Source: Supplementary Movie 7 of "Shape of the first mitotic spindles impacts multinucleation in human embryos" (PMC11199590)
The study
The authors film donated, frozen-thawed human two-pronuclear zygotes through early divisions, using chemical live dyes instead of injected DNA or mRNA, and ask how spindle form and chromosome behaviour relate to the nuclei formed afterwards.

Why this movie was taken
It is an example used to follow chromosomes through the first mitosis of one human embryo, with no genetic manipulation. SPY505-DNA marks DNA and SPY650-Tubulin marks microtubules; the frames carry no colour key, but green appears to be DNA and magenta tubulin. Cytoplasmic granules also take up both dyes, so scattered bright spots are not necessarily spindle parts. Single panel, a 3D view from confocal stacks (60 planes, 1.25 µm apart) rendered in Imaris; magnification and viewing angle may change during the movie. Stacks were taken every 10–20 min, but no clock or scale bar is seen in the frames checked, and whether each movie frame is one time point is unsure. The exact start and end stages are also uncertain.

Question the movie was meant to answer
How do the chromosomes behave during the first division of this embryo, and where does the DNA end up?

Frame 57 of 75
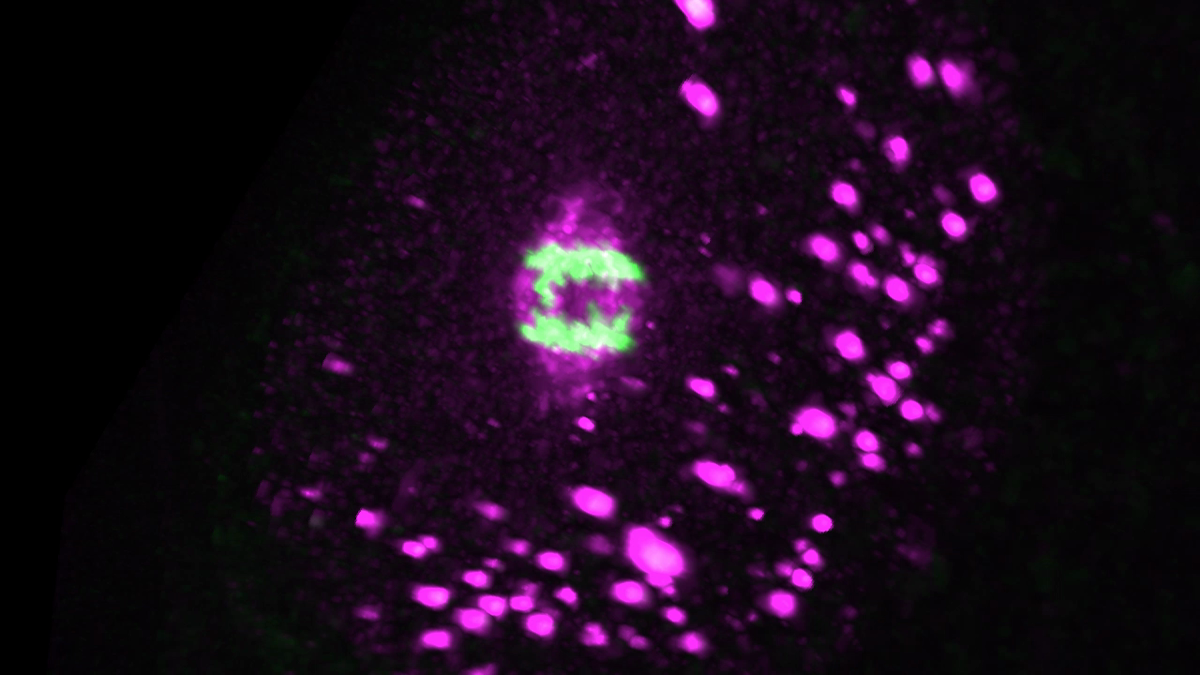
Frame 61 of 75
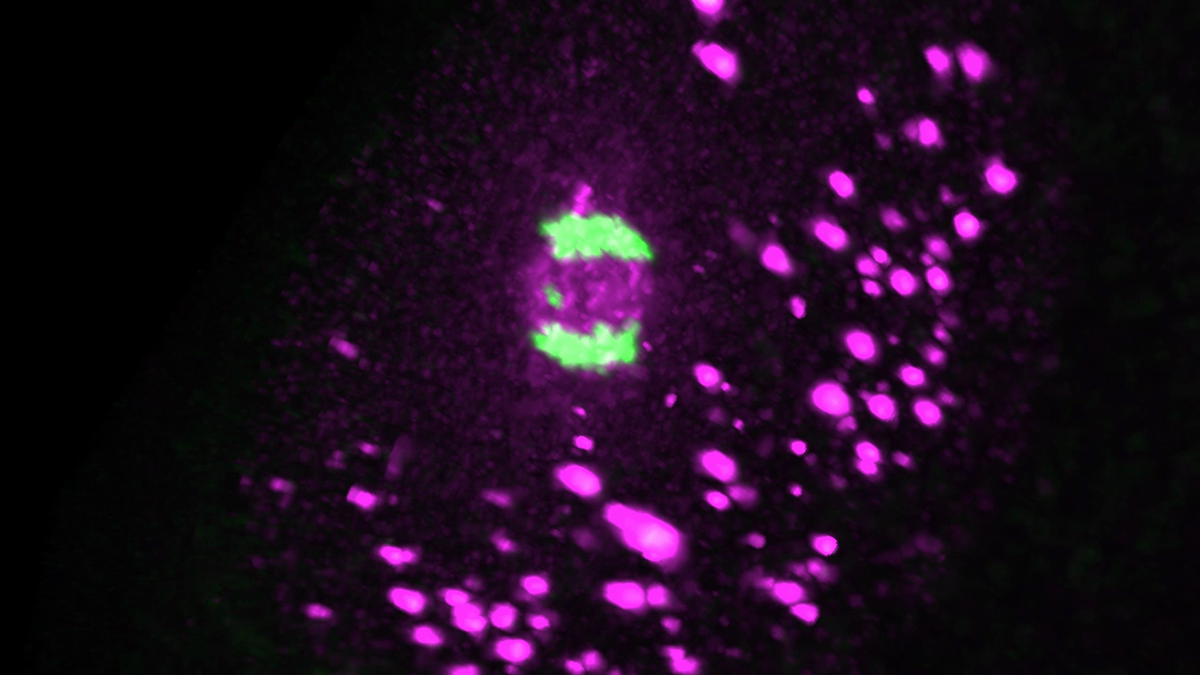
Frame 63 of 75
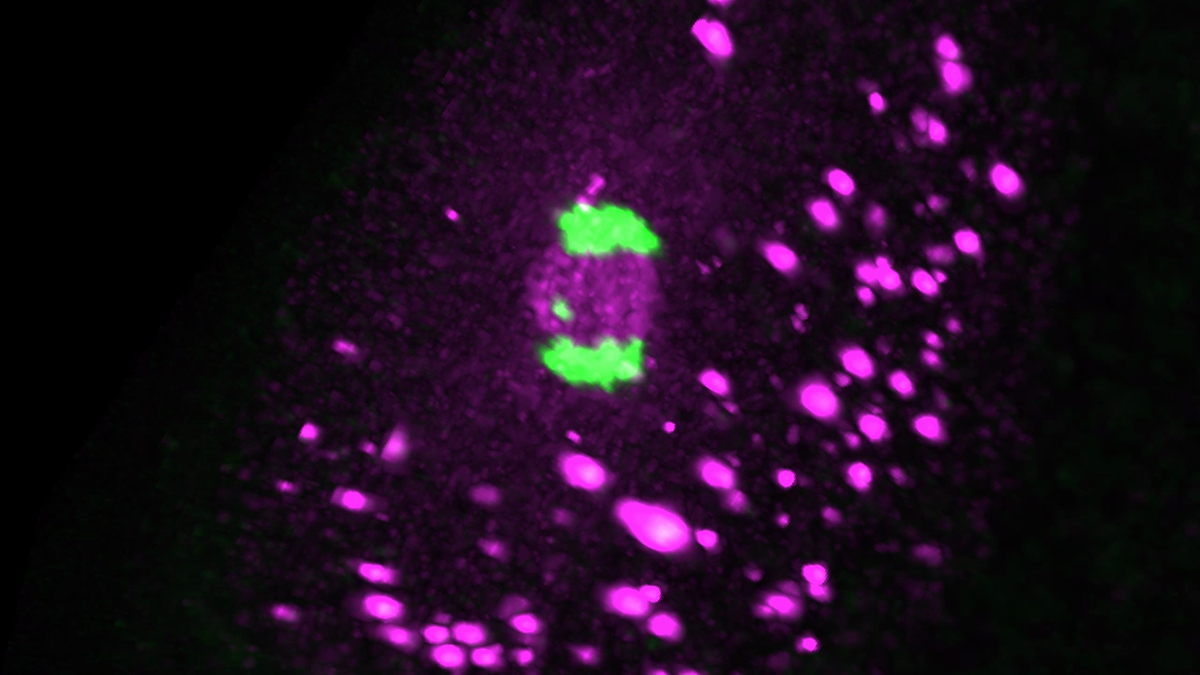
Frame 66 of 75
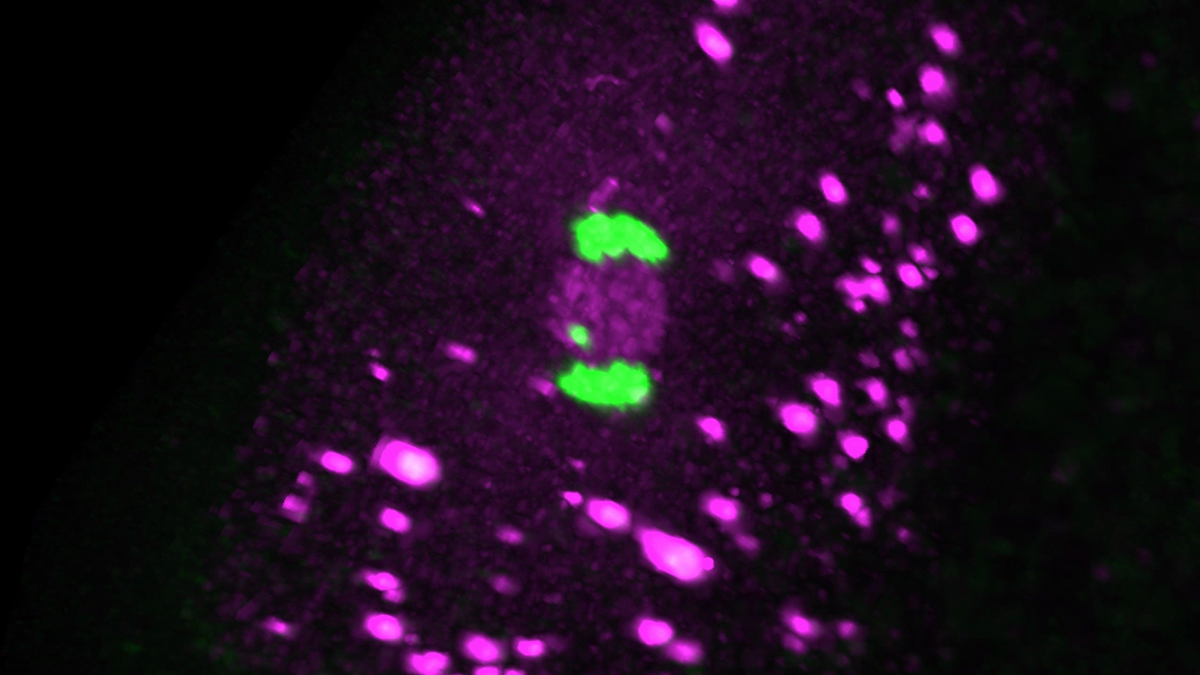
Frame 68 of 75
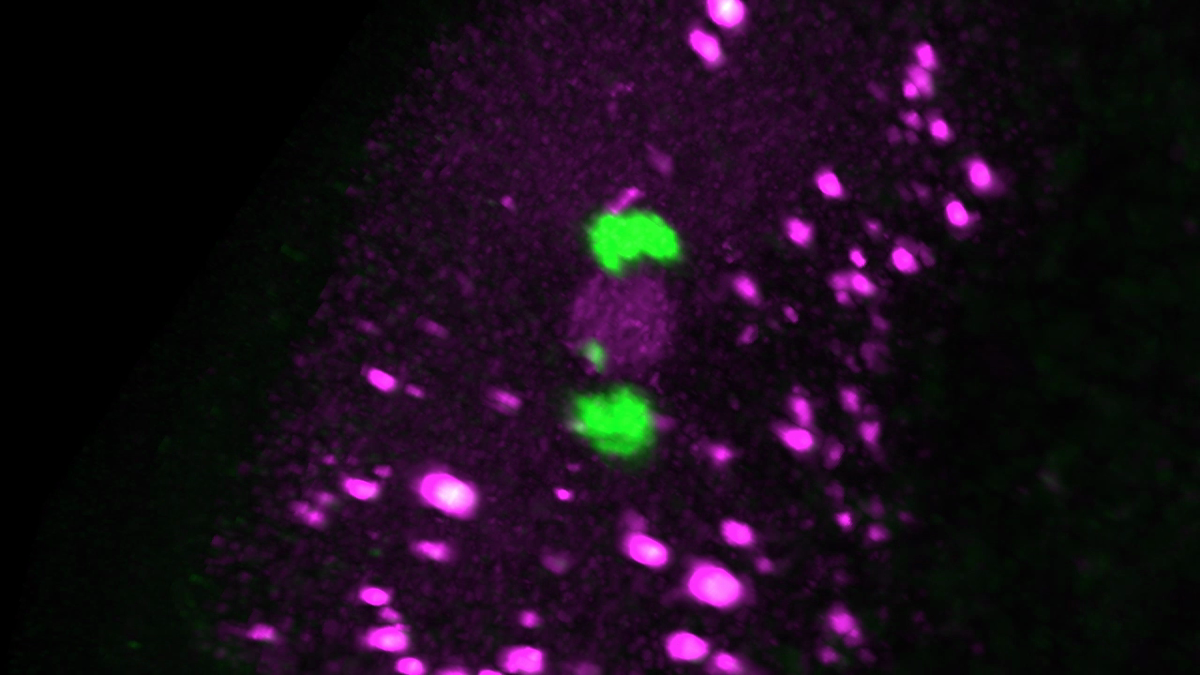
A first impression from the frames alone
The lagging chromatin seems to change sides: it trails from one set, then accompanies the opposite set, then is stranded. Seen: at frames 57-60 chromatin hangs from the set at the tuft-bearing pole and almost reaches the other set. By 61 an isolated body lies on the same flank, and at 63-66 it keeps a short gap to the opposite set while the first set recedes. From 68 it falls behind both. Inference: if the body is the trailing chromatin, it began joined to one set and was later held by or carried with the other. This fits a merotelic chromatid under unequal pull, a resolved or broken bridge, or a fragment riding the midzone. A whole chromatid crossing sides could leave reciprocal gain and loss. A single lagging body that can be followed through a change of partner is a direct lead on how embryos become mosaic.

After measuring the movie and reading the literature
Lagging chromosome trails one set, forms a micronucleus
In one filmed human embryo, a small piece of chromosome left behind during the first division follows one of the two separating sets for about three images, drops back, and ends up as a separate small nucleus in that set's daughter cell; whether it began joined to the other set cannot be told from images about ten minutes apart.

What would decide the claim could not be done: no rotated stacks, kinetochore label, faster imaging or sequencing. The change of partner rests on one body, one embryo and one interval between stacks.

The body is real. After metaphase the chromosome sets part, and a forked knob hangs from the left of the upper set. In the next stack it is replaced by an isolated body on the same flank. Frames 57-60 repeat one stack; the next follows about 10 min later by the stamps in Fig S5a.

Along the line joining the sets, the body lies at 0.43, 0.57, 0.63 and 0.68 at frames 57, 61, 63 and 66. Across the last three, its gap to the lower set falls from 0.14 to 0.09 of the separation while its gap to the upper set grows from 0.24 to 0.43. So it does accompany the lower set for three stacks. Then it drops back, to 0.64 and about 0.57, which goes against a lasting hold by that pole; the final positions are faint.

The start is ambiguous. The only join seen at 57-60 is to the upper set, which favours the first reader, but the tip is 0-5 px from the lower set. Two sisters parting late, with the upper one retracting and the lower one lagging, would look the same and needs no change of partner. I prefer this at about 55%; a true change stays at 12-15%.

The body is not finally stranded. Movie 8 and Fig S5a(v), shown by the authors as the same embryo, have a micronucleus in the granule-rich lower cell. It nears the main nucleus and stays separate. Whether that cell then has a normal set or an extra chromosome depends on the untested origin.

No such body lies between the sets in 2 of 2 other testable first divisions, Movies 1 and 3. My first check of Movie 3 was faulty, because it measured from the polar body, and was redone. Movie 3 has small faint green bodies after cleavage, of unknown origin, so it is not a clean negative.

The paper reports the lagging chromosome and its micronucleus and marks both, without discussing which set it came from. The nearest other paper, PMC9643329, filmed lagging chromosomes and micronuclei in human first divisions; unequal pull and lazy kinetochores are established in cultured cells. What is left as new is a short projected track of one known event.

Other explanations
(a) The tail was wholly drawn into the upper set and the body came from the lower set or was hidden by overlap: about 15%. Same flank and similar size argue against; the one unsampled interval and single view leave it open.
(b) True change of partner, a merotelic chromatid first pulled up and then won by the lower pole: about 15%. For: fraction 0.43 to 0.57 crosses the midpoint, and the seen join is to the upper set. Against: the 0.43 comes from a hand-trimmed knob, one interval only, and the upper set's own retreat supplies much of the change.
(c) Broken bridge or acentric fragment: about 10%. Near contact with both sets at 57 permits it; no thread in brightened frames 61-70, but this dye and rendering could miss one.
(d) Fragment or chromatid carried passively in the midzone: about 5%; the fall back after 66 favours it, the approach to the lower set at 61-66 does not.
Artefact (granule, repeated frame, bleaching) rejected: green without strong magenta in 5 separate stacks (61, 63, 66, 68, 71), and marked by the authors.

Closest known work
PMC11199590 (source, opened): same embryo, lagging chromosome to micronucleus. Left over: the tracked positions and the near contact with both sets at 57.
Nearest other paper, PMC9643329 (opened, passages): live human first mitosis, lagging chromosomes in 7/27 bipolar divisions, micronuclei in 4/27, merotely suggested. Same event; no partner change in the passages read.
PMC8629432 (opened, passages): lazy, sometimes stretched kinetochores in human cultured cells, mostly corrected in anaphase; uncorrected ones give more micronuclei. Has the kinetochore resolution this movie lacks.
PMC5966435 (opened, passages): microtubule number favours segregation of merotelic laggards to the correct pole; cultured cells.
PMC7618924 (opened, passages): human blastocysts, micronuclei mostly inherited passively by one daughter; later stage.
PMC8668953: search listing only.

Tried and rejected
Matching knob and body by summed green: saturates at 255 and zoom varies, so it cannot decide identity. Granule registration: scores 40-72 within most repeats but 5-25 across real time steps, so drift could not be removed. First midzone script failed; the repaired one wanders and was not relied on, though its value at 75 goes against accompaniment. Call-39 detector on Movie 3 latched onto the polar body; replaced by a check. The call-40 detector finds the known body at 61-68 but not at 71-75, so it cannot exclude faint bodies. Red channel at the knob: no clear fibre. Search for a reported change of partner: none found.

